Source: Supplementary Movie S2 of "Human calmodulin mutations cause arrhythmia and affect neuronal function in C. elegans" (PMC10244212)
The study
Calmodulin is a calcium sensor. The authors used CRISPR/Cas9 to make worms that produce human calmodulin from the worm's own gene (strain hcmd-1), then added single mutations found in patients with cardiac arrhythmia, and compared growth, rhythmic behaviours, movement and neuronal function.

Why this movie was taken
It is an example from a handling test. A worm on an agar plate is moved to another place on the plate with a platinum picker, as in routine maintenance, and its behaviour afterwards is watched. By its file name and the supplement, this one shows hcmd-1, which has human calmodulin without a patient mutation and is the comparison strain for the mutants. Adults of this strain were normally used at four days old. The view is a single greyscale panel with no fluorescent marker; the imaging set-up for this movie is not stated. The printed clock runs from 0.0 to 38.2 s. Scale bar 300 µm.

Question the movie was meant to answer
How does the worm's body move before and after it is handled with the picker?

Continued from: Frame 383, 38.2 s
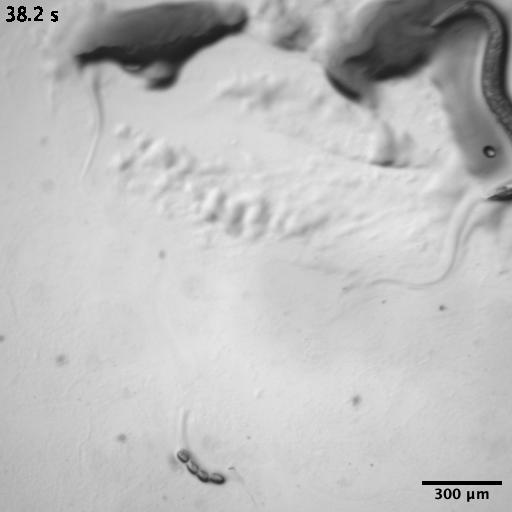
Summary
Crawling depends on motor neurons contracting body-wall muscle on alternate sides, with stretch feedback helping to relay each bend along the body. Touch neurons feed the interneurons that choose direction. Calmodulin senses the calcium that rises as these cells work. Until about 8.4 s this hcmd-1 adult held shallow bends, with small swings of its probable head and a slow backward slide of roughly 100 µm between 3 and 5.8 s. The picker reached the plate at about 9.1-9.8 s and probably lifted the worm by 10.9 s. Touchdown came at 15.8-16.1 s, and the body was uncovered from 16.6 s; a jump of the view at 11.8-11.9 s leaves the time in transit uncertain. The head moved by 17.2 s, and forward crawling followed by 19.7 s. Progress stalled from about 20.2 to 21.5 s, probably because film held the tail and bends slipped, then resumed at about 200 µm/s before the tail came free near 22.7 s. The worm then ran at about 240-270 µm/s with little slip. It reversed at 30.4-31.0 s, paused, came forward through a deep turn, and reversed again at 37.4-38.2 s.

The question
The movie answers the question partly. Before handling, the body shows shallow, nearly fixed bends and only slow drift (0.0-5.8 s). After release it shows deeper bends starting at the head and travelling tailward, fast forward crawling, and two reversals (17.2-38.2 s; 23.3-29.0 s is clearest for forward crawling). Handling was therefore followed by vigorous, coordinated movement without visible paralysis, sustained coiling or convulsion in the parts seen. In the companion example of the D96V patient mutant, the worm crawled before pick-up but afterwards stayed in one place for more than 50 s, moving mainly at its ends, before it crawled away. That contrast fits normal recovery here, although the mutant was put down at a lawn edge, where surface and food differ. Faster crawling after transfer with a platinum wire is also known in other worms (PMC8932558). The baseline is short, the picker hides the body during pick-up, and parts leave the view later. Touch cannot be separated from lost food contact, and one animal cannot rank human against worm calmodulin.

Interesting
First, the reversal at 30.4-31.0 s was fast, at 400 µm/s or more against about 250-280 µm/s forward, and a pause and deep turn followed. Spontaneous reversals in other work run near forward speed (PMC8932558), so nose contact or lasting arousal from handling may have driven this one. I am unsure, because the head was out of view. Filming the whole animal with AVA calcium imaging after gentle and rough transfers would test it.

Second, the head-bend cycle changed little, from about 2-2.5 s with the tail in film to 1.9-2.0 s once free, while progress went from almost none to about 240 µm/s. Load may therefore alter travel much more than rhythm. I am fairly confident of the stall, less of its cause, since only a few cycles were seen. Crawling could be compared across films of graded stickiness.

Third, the second reversal followed deep head bending on the film. Nose touch may have triggered it, but I am unsure because spontaneous reversals look the same. Repeated film encounters in nose-touch mutants, with AVA calcium imaging, would help.

